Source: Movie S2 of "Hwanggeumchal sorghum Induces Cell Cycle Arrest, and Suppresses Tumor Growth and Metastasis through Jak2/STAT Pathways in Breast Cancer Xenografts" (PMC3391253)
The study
The authors test an extract of the sorghum variety Hwanggeumchal (HSE; ground grain extracted with acidified acetonitrile, then methanol) on human breast cancer cell lines in culture and on tumours grown from them in nude mice.

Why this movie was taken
It is the treated half of a pair. It shows MDA-MB 231 cells, a human metastatic breast cancer line, in DMEM containing 10 µg/ml HSE; the companion movie shows the same line without HSE. Imaging is phase contrast in a single panel, with no fluorescent marker, so grey levels reflect optical differences and not a particular protein. Cells were plated on 35 mm dishes and kept at 37°C. The methods give 1 frame per hour from HSE addition (0 h) up to 24 h, but this file has only 7 frames, so the interval between its frames is uncertain. No clock or scale bar is visible in the frames supplied; pixel size is not stated.

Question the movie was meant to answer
How do the shape, movement, number and cell-to-cell contacts of MDA-MB 231 cells behave over time in medium containing HSE?

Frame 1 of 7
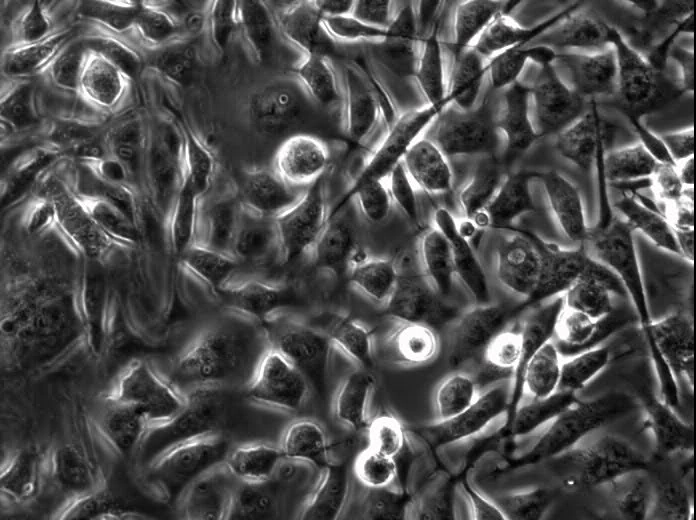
MDA-MB-231 cells are triple-negative breast cancer cells that, as known from other work, carry little E-cadherin and are rich in vimentin. They behave like mesenchymal cells: each grips the dish through integrin adhesions, pushes out an actin-driven front, pulls in its rear by myosin contraction, and slides past neighbours rather than sealing into a sheet. The experiment asks whether HSE, a grain extract probably rich in polyphenols, disturbs this spreading, crawling and dividing, or the cells' survival.

At the start the population is dense and mostly well attached. Spindle-shaped, triangular and broadly spread cells lie side by side, and some stretch thin processes across several neighbours, which fits strong adhesion and a polarised cytoskeleton. Contacts are irregular, with overlaps and open gaps, as expected where stable epithelial junctions are scarce.

A minority have rounded up, and their thicker bodies look bright in phase contrast. Two pressed together low in the field could be daughters finishing division; other single round cells could be in mitosis, loosely attached or dying, and one frame cannot separate these. The bright clump among the spindle cells at one edge may be dying cells or debris. Since this is probably close to HSE addition, these features serve as the baseline and cannot yet be credited to the extract.

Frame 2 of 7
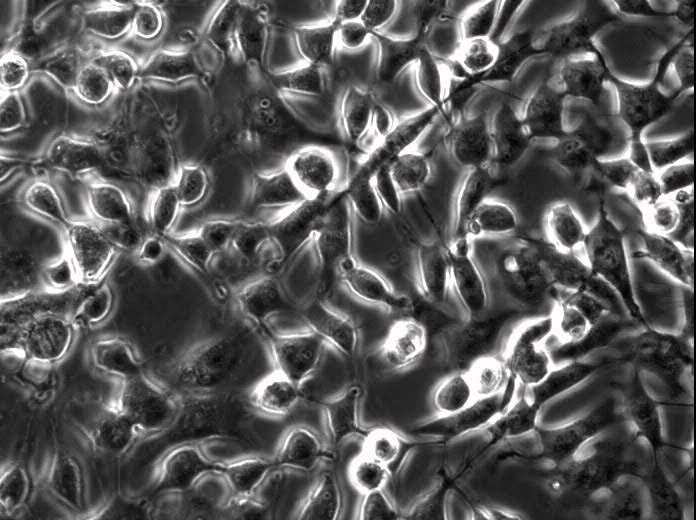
The cells are still rearranging, but they are also losing their spread hold on the dish. In the left half few cells can be followed from the first frame, and only about a third of local patches of the layer keep their pattern, so cells probably crawled past one another during this interval. What they leave is a contracted layer: margins pull in, bare gaps open, including a large one at the left, and many bodies become compact or teardrop-shaped, joined by thin strands. These are probably retraction fibres and stretched processes left where adhesions outlasted the withdrawing edge. Myosin contraction probably now outweighs actin protrusion and integrin adhesion, through weakened focal adhesions, raised Rho/ROCK activity or both. The effect is uneven, as a long spindle-shaped line still crosses the upper field.

More cells are rounded and bright. Below centre a triangular cell has drawn up into a bright body, and the round cell near the centre has become ragged, which suggests membrane blebbing and early death, although phase contrast cannot prove apoptosis. The low doublet has stayed round instead of flattening, which weakens the earlier reading of daughters finishing division if the interval spans hours. HSE could cause this retraction, but medium, solvent or imaging stress could too.

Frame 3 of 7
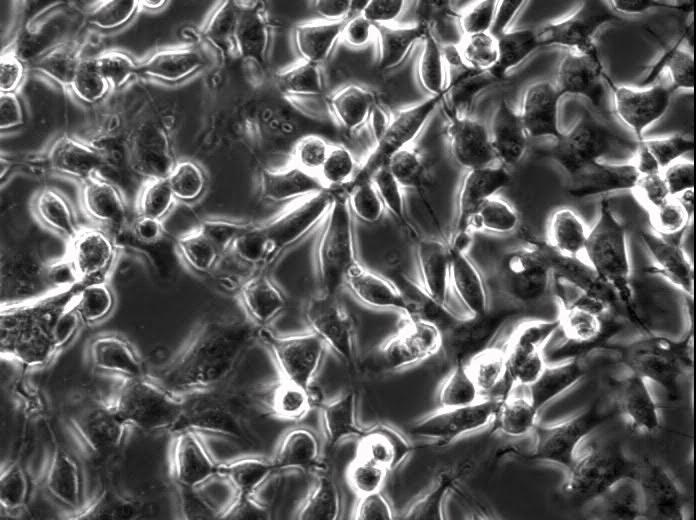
The population now largely stops crawling and keeps contracting in place: about 70% of local patches of the layer keep their pattern, against about a third in the interval before, so most cells can be recognised where they were. Protrusion and adhesion turnover have probably slowed while tension persists.

Beside the large left-hand gap, one cell becomes diamond-shaped, and a broad one at the far side rounds up. Below centre, the cell that had drawn up is now a bright sphere. The gap stays open, so protrusion is not refilling the space. Cells remain tethered by thin strands that converge on shared points, as expected if contractile tension outlasts spreading. The long spindle-shaped line now resolves into two cells meeting end to end.

The large round cell above centre has been replaced by two smaller, touching round bodies. Division is possible, but the two are unequal, and a flat neighbour that lay against the round cell is no longer seen, so that neighbour rounding up beside a shrinking cell fits too.

The ragged central cell has widened into a lobed, irregular body; my early-death reading is less secure, since blebbing and attempted respreading both fit. The low doublet remains round, probably stalled or dying.

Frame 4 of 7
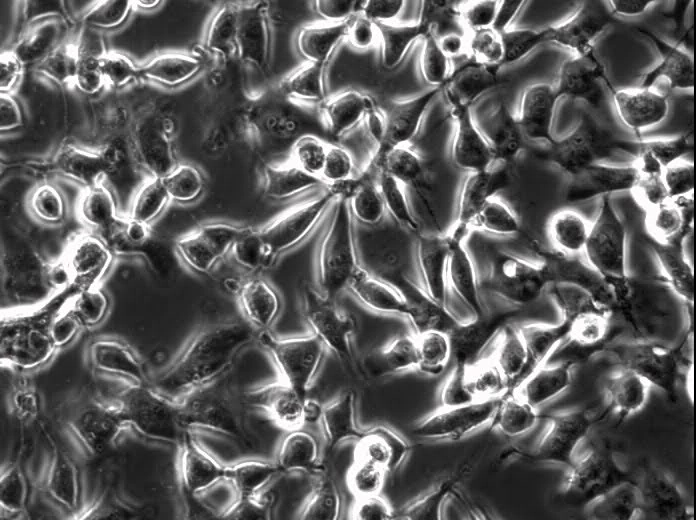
Contraction now plays out cell by cell, with rounding and recoil in most places and a hint of spreading in one. Above centre, the upper of the two end-to-end spindle cells has drawn its lower end away from the shared attachment point, leaving granular residue where several cells still converge; the point holds although one arm has left it. Right of centre, an oval cell has become nearly spherical, through mitotic entry or loss of adhesion; in the lower right, an elongated cell has shortened into a round body fringed by probable retraction fibres. At the left, a teardrop cell has lost its thin tether to the cell below and sits alone, as if contraction finally pulled its tail free.

In the crowded lower-right cluster, one bright round cell has become irregular and granular, possibly blebbing or dying. At the cluster's upper edge a thin, fan-shaped margin has widened, so some cells probably still protrude.

The ragged central cell has resolved into a round body beside a flatter one. This weakens my early-death reading: division with one daughter spreading first, or two overlapping cells separating, now fits better. The round pair above centre still touches, and one member has become more granular; neither has spread. The low doublet is unchanged. The large gap stays open, indicating little net migration.

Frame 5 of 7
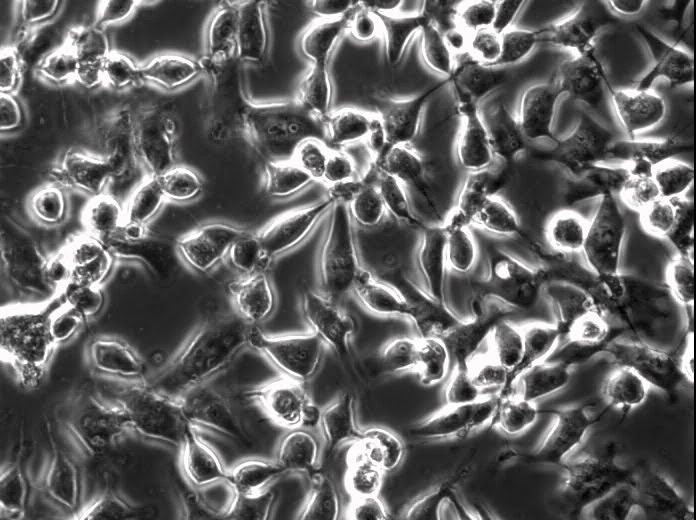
Retraction is now pulling in cells that had still been long and polarised. Right of centre, one of two parallel spindle cells has drawn its tail up into a compact oval, while its upper end stays anchored at the shared junction and bare dish is left where the tail lay. The tapered cell above it has shortened too. Probably the distal adhesions released, and myosin tension hauled each body toward its remaining attachment: movement by collapse, without a new leading edge.

The nearly spherical cell nearby is still round and undivided, which makes loss of adhesion or mitotic arrest more likely if the interval is hours. The round partner in the central pair has turned lobed and ragged again, so my division reading weakens and blebbing, perhaps dying, regains ground. At the low doublet, a flat neighbour has drawn in its pointed corner and become a rounded, granular crescent against the upper cell, while both doublet cells look more vacuolated, consistent with degeneration.

Of the round pair above centre, the upper-left member has become elongated, lumpy and granular, so injury or death now fits it better than a daughter about to respread. The response remains uneven: a broad, flat cell above centre stays spread, although its upper edge has begun to pull in. The large left-hand gap remains open.

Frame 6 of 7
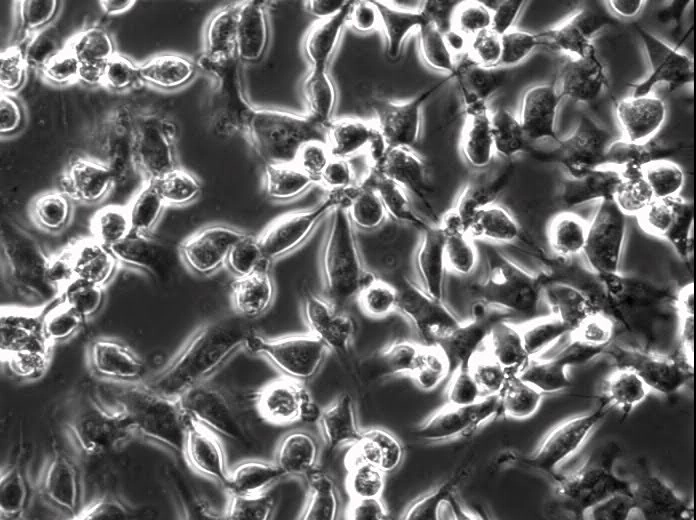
Rounding now takes in more of the cells that had kept some hold, and several round bodies are deteriorating. Just below centre, an elongated cell has drawn into a bright sphere, probably as its end adhesions released under myosin tension. The broad, flat cell above centre, my example of lasting spread, has a still sharper, brighter margin, so it too seems to be thickening. In the crowded lower-right cluster, cell bodies gather around a shared attachment point like a rosette, while a broad cell below it narrows into a smooth spindle: adhesion persists, but on less area.

The ragged central cell is still lobed, its bright part now split into several vesicle-like bodies. Repeated change of shape without spreading favours blebbing and injury over division. The upper-left member of the pair above centre is also shedding small lobes from one side, which looks like blebbing and weakens any reading of a healthy daughter; its partner stays round. A cell left of centre and members of the upper-left group look more granular, probably stressed or dying, though phase contrast cannot identify the death pathway.

The nearly spherical cell remains undivided, and the left-hand gap is still unfilled.

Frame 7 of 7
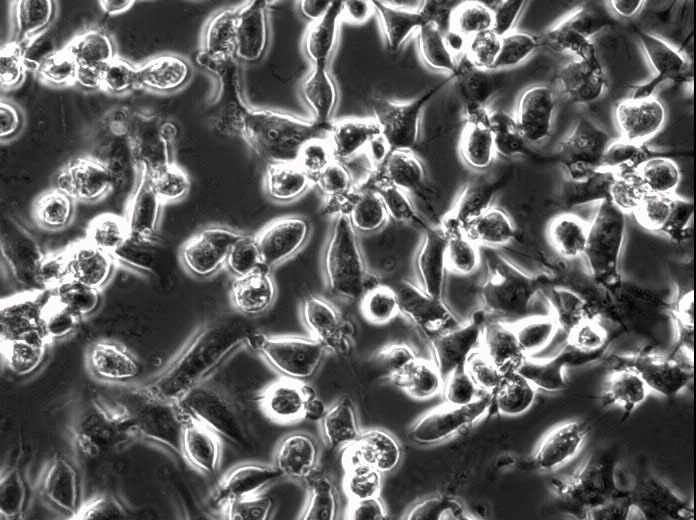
The cells' remaining tethers are now giving way, so contraction ends in isolated bodies rather than movement. Left of centre, a tapered cell has lost the long process joining it to the central cluster and recoiled into a teardrop against its other neighbours. In the upper-left row, the end cell has likewise lost its pointed tip, and at the lower right a long spindle has shortened into an oval. This loss of the longest extensions fits adhesions failing under sustained myosin tension, with no new leading edge forming. Positions barely change otherwise: about 90% of local patches of the layer keep their pattern.

Deterioration spreads with the recoil. Below the left-hand gap a small cell has become an isolated, granular oval; beside the low doublet a dome-shaped cell has turned vacuolated; and the upper-left member of the pair above centre is breaking into lobes. Below centre, an elongated cell has separated into a compact oval body and a lobed mass beside it, probably blebs or a collapsed neighbour. Some cells are probably dying, but most remain attached, and several flat or triangular cells still hold their spread.

The nearly spherical cell has not divided, and the left-hand gap stays open. Overall, the cells stop crawling early, then retract in place. In the companion movie without HSE, most cells stay spread and keep changing places, so this course goes with the treatment, though a solvent effect is not excluded.

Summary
MDA-MB-231 cells, known as mesenchymal-like cells rich in vimentin and lacking epithelial markers (PMC7522716), stay spread while actin protrusion and integrin adhesion balance myosin tension. Here that balance shifts toward contraction, by an unproven route, and crawling stops. Hours cannot be assigned; if the frames evenly cover 24 h, each step is about 4 h.

In frame 1, a crowded population is mostly flat or spindle-shaped. By frame 2 the layer has rearranged, margins have withdrawn and gaps have opened. From frame 3 cells hold their places: the share of local patches keeping their pattern rises from 31% in the first step to 70%, 76%, 85%, 90% and 91%. In frames 3–5, bodies hang from thin strands, some tethers release and spindle cells haul in their tails. In frames 6–7, rounding spreads, more bodies become granular, vacuolated or lobed, and the last long processes recoil. Most cells stay attached and some remain flat, with probable death in a minority.

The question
The movie answers it well for shape and movement. Cells go from spread to compact, most sharply between frames 1 and 2, and continue through frame 7; the area of bright phase halo, a sign of thicker bodies, roughly triples, from 3% to 11%. Movement drops after frame 2 and becomes mostly recoil toward remaining attachments; the left-hand gap is open by frame 2 and unfilled in frame 7. Broad side-by-side contacts shrink to strands and tight clusters, with tethers breaking in frames 4 and 7. Number is unresolved: there is no obvious expansion or mass detachment, no certain division, and no count.

Without HSE, most cells in the companion movie stay spread and keep exchanging places, with only 27–36% of patches preserved at every step, while bright round cells and touching pairs gather late. Those were not counted. The contrast fits an HSE effect on adhesion and motility, but it is one field each, assumes equal frame intervals, and needs a solvent control.

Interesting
1. Arrest follows a first interval in which the treated layer rearranged about as much as untreated cells. The extract may need time to act, or contraction may stop crawling only once protrusions are lost. The timing is clear; the cause is a guess. Short-interval imaging with HSE washout and a solvent control would test it.

2. Several retracting cells converge on shared points, forming a star above centre by frame 3 and a lower-right rosette by frame 6. One arm leaves the star in frame 4 and another in frame 7, yet the hub remains. These may be adhesive or matrix foci that resist tension. Staining for paxillin, fibronectin and N-cadherin, with ROCK inhibition, would test it.

3. Fates differ between neighbours. An elongated cell below the left-hand gap stays flat through frame 7. In the round pair above centre, one member turns lumpy by frame 5 and breaks into lobes by frame 7 while the other stays round, so failed division or two injured neighbours both fit. A right-hand cell stays round and undivided from frame 4. Live H2B imaging, phospho-histone H3, annexin V and caspase-3 would separate mitotic arrest from death.

